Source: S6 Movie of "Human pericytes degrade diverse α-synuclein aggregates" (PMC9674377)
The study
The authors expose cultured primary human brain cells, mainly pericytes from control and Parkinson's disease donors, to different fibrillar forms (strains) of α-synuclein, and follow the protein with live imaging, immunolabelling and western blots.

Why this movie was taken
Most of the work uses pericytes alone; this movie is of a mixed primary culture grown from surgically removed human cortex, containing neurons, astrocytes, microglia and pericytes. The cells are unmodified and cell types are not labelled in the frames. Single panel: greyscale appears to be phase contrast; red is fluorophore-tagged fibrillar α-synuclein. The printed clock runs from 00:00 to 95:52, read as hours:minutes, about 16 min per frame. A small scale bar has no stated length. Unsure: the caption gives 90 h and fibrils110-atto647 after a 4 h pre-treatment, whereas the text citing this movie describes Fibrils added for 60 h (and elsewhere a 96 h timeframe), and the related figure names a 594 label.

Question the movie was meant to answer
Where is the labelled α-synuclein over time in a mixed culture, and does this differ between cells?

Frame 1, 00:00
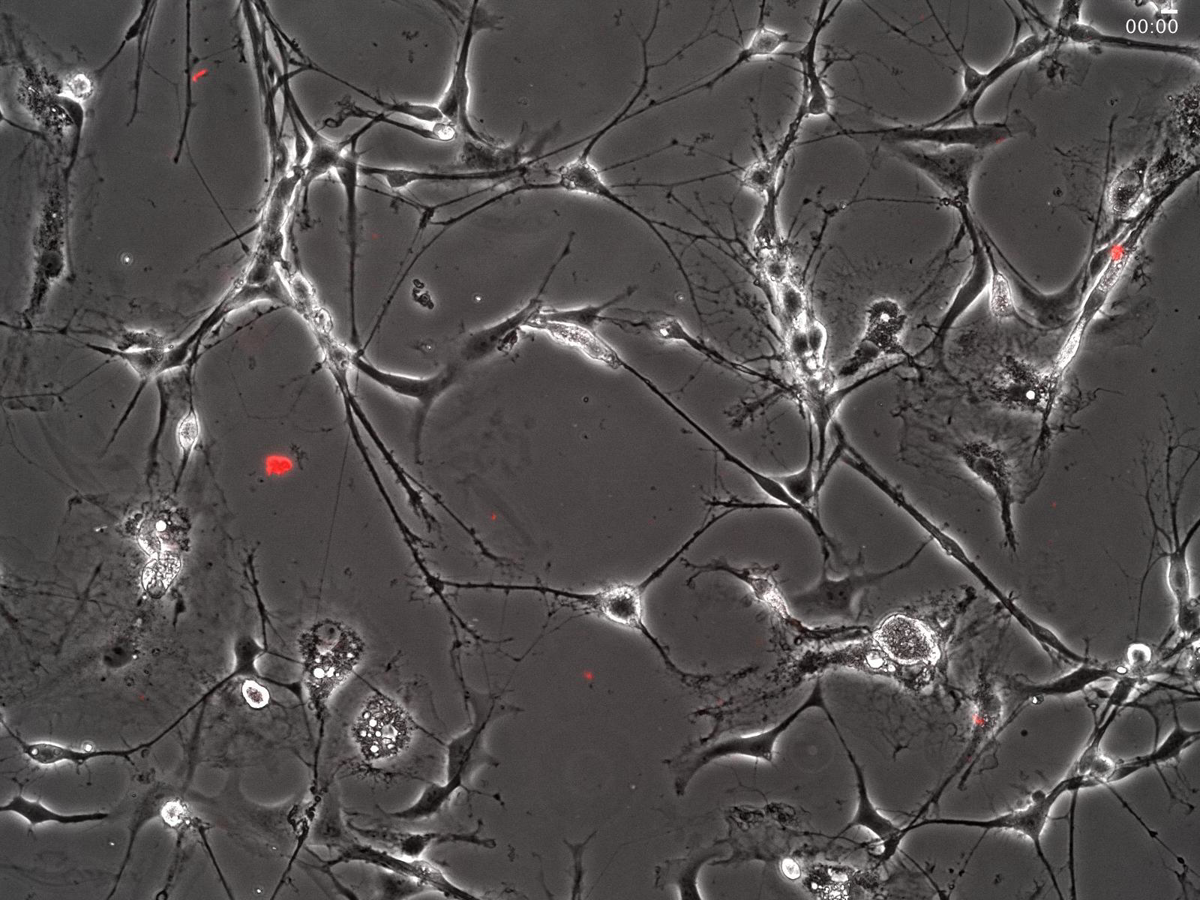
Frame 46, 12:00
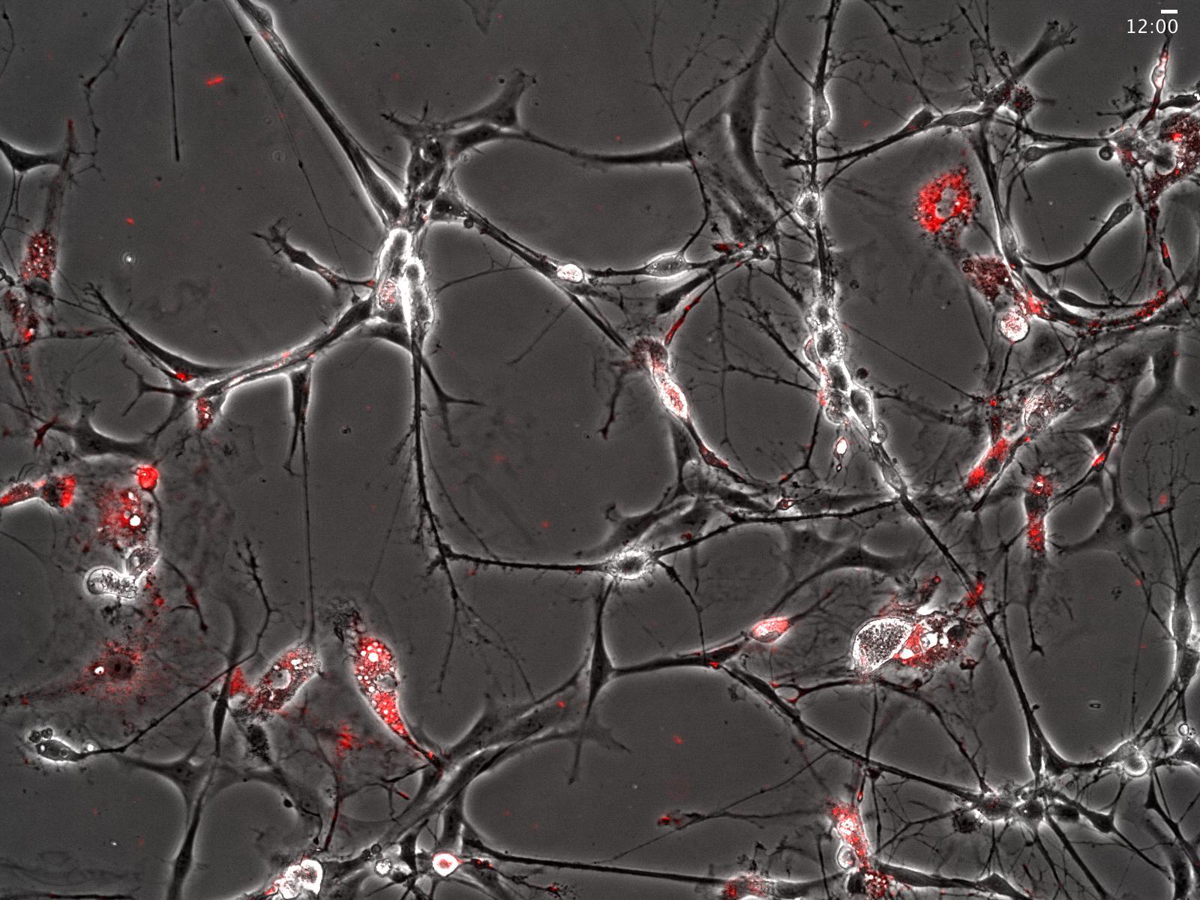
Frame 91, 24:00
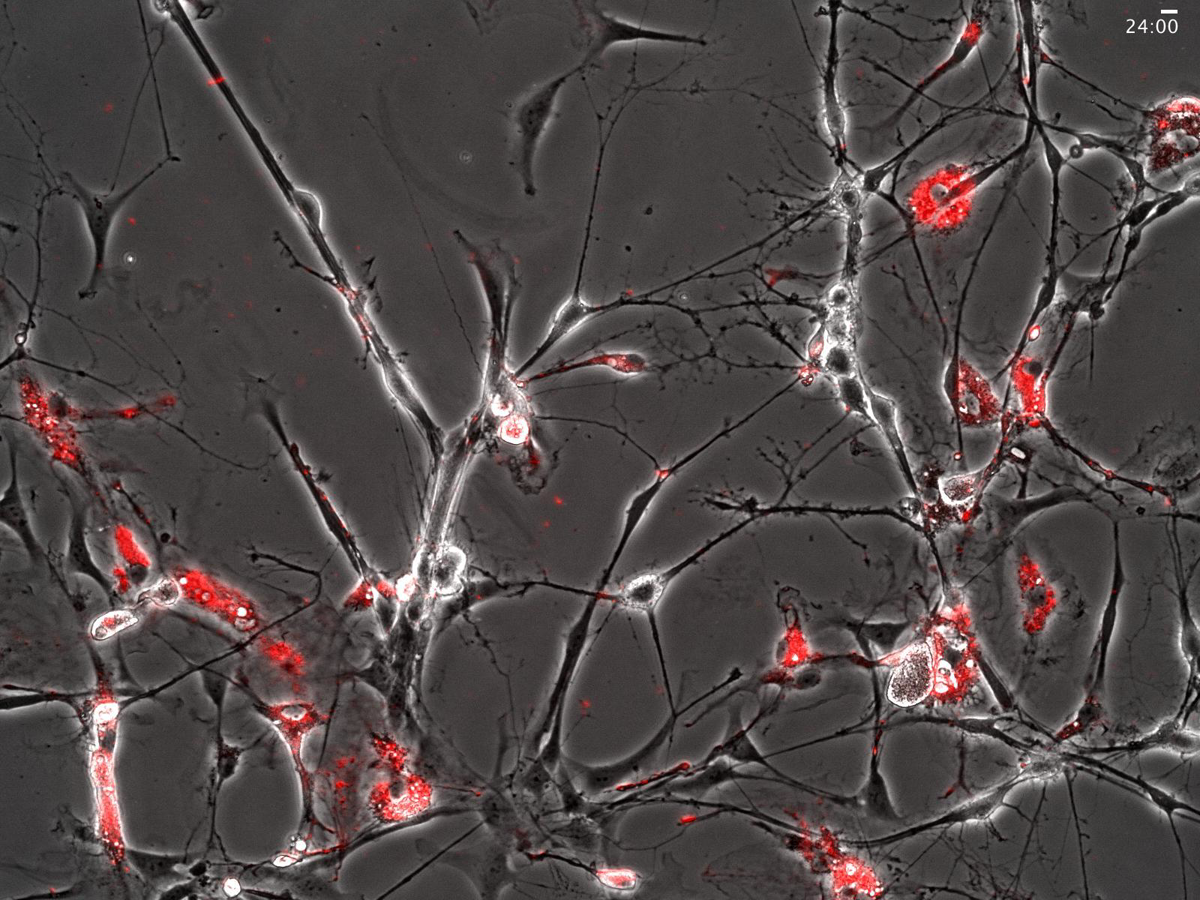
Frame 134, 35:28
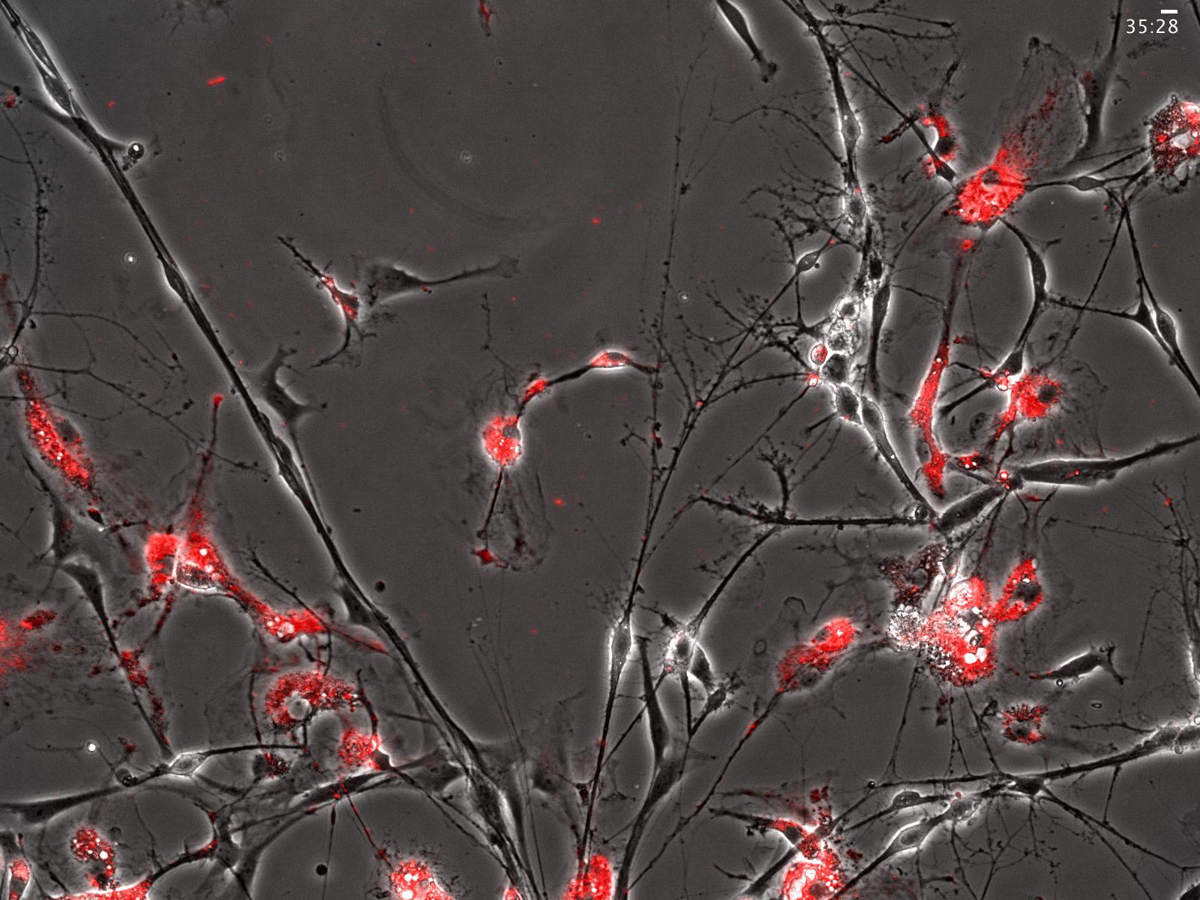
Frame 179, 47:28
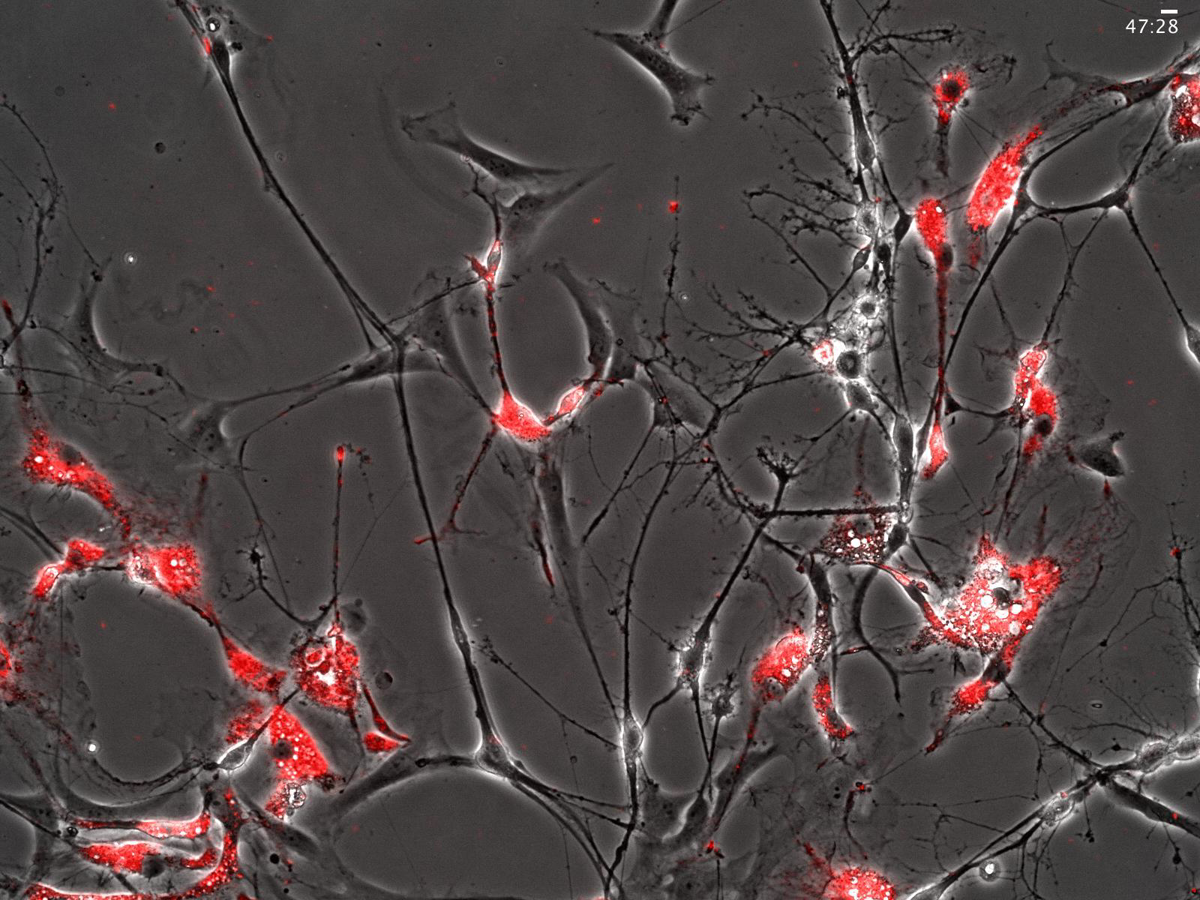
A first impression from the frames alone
Label keeps rising for about two days although little of it was visible outside cells at the start; part of the rise could be dye unquenching in lysosomes rather than uptake. The frames show almost no cell label at 00:00, then a near-steady rise to about 47 h and a plateau. The few visible aggregates are far too small to supply this. My notes took brightness as amount taken up. Densely labelled proteins are known to self-quench and can brighten when unfolded or cleaved, so the rise could include breakdown, and the plateau could mean exhausted supply, completed unquenching or a saturated store. The reading depends on the protocol: if a 4 h pre-treatment ended in a wash, a long rise without added fibrils would be hard to explain by uptake from the medium. If fibrils stayed in, continued uptake is the simpler account. Which applies is unclear from the background.

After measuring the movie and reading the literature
Cells fill with labelled protein for two days
In one movie of a mixed human brain culture, red-tagged α-synuclein appears in cells from almost nothing and builds up for about two days, most simply because cells keep taking up fibrils left in the medium, although whether the dye also brightens inside cells was not tested.

The cause of the rise is untested: no movie or supplement gives a proven wash, a digestion test of the labelled fibrils or a lysosome inhibitor. What is seen, in 1 mixed-culture movie, is that red label fills cells over about two days. Red area goes from 0.13% of the field to 2.6% at 12 h and 6.1% at 47.5 h, then stops growing and drifts down. The rise slows throughout. All 6 tracked red blobs followed for at least 15 h gained signal (2.8 to 18-fold), while 7 of 11 shorter tracks rose and 4 fell, so not every loaded cell keeps gaining at all times. Blobs can merge. The plateau in brightness is partly a display effect, because red clips increasingly.

Uptake from the medium is the simpler account. Spots increase about 25-fold in number but only about 2-fold in median brightness, although a fixed threshold mixes the two. The Results say fibrils were added for 60 h, against a caption saying 4 h pre-treatment. S6 starts almost unlabelled, whereas pre-treated S1 starts with loaded cells; I infer that S6 starts at addition. The reader's supply argument fails if 100 nM was used: sub-resolution fibrils in the medium could supply the load, under assumed geometry. Antibody measurements in the sister paper rise with exposure without relying on dye.

Unquenching remains possible as a contributor. In S1, 5 of 5 tracked pericytes rose 1.75-2.45-fold within 3-8 h after a nominal wash, and the rise survives a background-independent measure, 1.6-2.15-fold at peak. But puncta numbers rose too, doubling in one cell. Sharpness changed over the first 2 h, background later drifted, fibrils stick to cells, and no outside control spot qualified. One engulfed clump in S6 did not brighten while it could be followed alone, but it was clipped. S2 and S5, also nominally washed, rose as well, so a rise alone cannot tell the protocol.

The rise is already shown as stills in Fig 6A and Fig 1B, and related fluorescence time courses are published. What is left is a curve for one field and an untested caution that brightness may not equal amount.

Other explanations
A. Dye unquenching contributing a material share: about 30%, as main cause about 5%; untested. FOR: two molar equivalents of NHS dye offered per monomer. In S1, 5 of 5 tracked pericytes rose 1.75-2.45-fold within 3-8 h. It survives a wider circle (peaks 1.85-2.48 in four, 1.98 in E at 12 h) and an offset-independent high-pass sum (peaks 1.6-2.15). The fall in blots from 4 h to 24 h (Fig 1G-H) contrasts, but truncation can remove those epitopes. AGAINST: S1 puncta also multiplied (A 29 to 39, later 45-47; B 20 to 40; C 31 to 45; D 31 to 45; E 21 to 28-30), so brightening and arrival are mixed. In S6 number dominates. The one engulfed clump showed no brightening (mean 162-174, apart from 156 at frame 25, against 172-178 before; area 241-441 px up to frame 52; later 909-937 px merged with other label, uninterpretable), though clipped. High-pass gains fall to 0.97-1.34 by 12 h.
B. Stuck fibrils released or collected after incomplete washing: about 15% for S6 and a strong rival for S1; fibrils adhere.
C. For S1: focus (phase sharpness 4.1 to 6.1 in 2 h; nuclei look sharp at frame 1), vesicle fusion, black-level clipping (background later rises 0 to 17). Non-stationary S1 spots also rose about 1.7-2.3-fold, with no true outside control. S5 spots stayed near 1.0 for 4 h on ring-subtracted sums, but their whole-field median peak rose 102 to 134.
D. Loaded cells entering the field: gives steps, not the whole rise.
E. Gain or lamp: about 3%; clipping does affect the plateau.

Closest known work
Nearest is the source paper, PMC9674377 (opened by passages): same rise as stills, read as sustained uptake. New here is only a curve for one movie and the unresolved dye caution.
PMC9569325 (opened): fibrils or ribbons at 100 nM, pericytes; uptake within 2 h, maximal at 24 h; antibody flow signal rises with time; no mixed-culture live curve found.
PMC12808593 (opened): Alexa 488 fibrils, microglia-neuron co-culture, frame fluorescence over 48 h; largest changes in 16-24 h, level by 32 h; pre-seeded cells, early rise in the neuron-seeded arm, none reported in the microglia-seeded arm.
PMC10834256 (opened): human microglia, pHrodo fibrils, time-dependent rise; pH dye.
PMC12758206 (opened): washed microglia clear fibrils, half-life about 6 h; a clearance context, rodent cells and blots.
PMC7837481 (opened): fibrils adhere to cells.
PMC11855147 and the other hits: openings only. Checks found no direct quenching match.

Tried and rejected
Fixed clump box missed the clump, redone by tracking. Stationary-spot control in S1 and S5: 0 of 42 and 0 of 20 spots qualified. S4 measure invalid. Substrate specks too noisy to test depletion. Exponential time constant depends on window (16 or 30 h), so none is claimed. My first draft said S1 puncta numbers rose only modestly; B doubled and C and D rose by almost half, so this is withdrawn. It also rested the S6 cell claim on one cell; replaced by the track counts of a check.

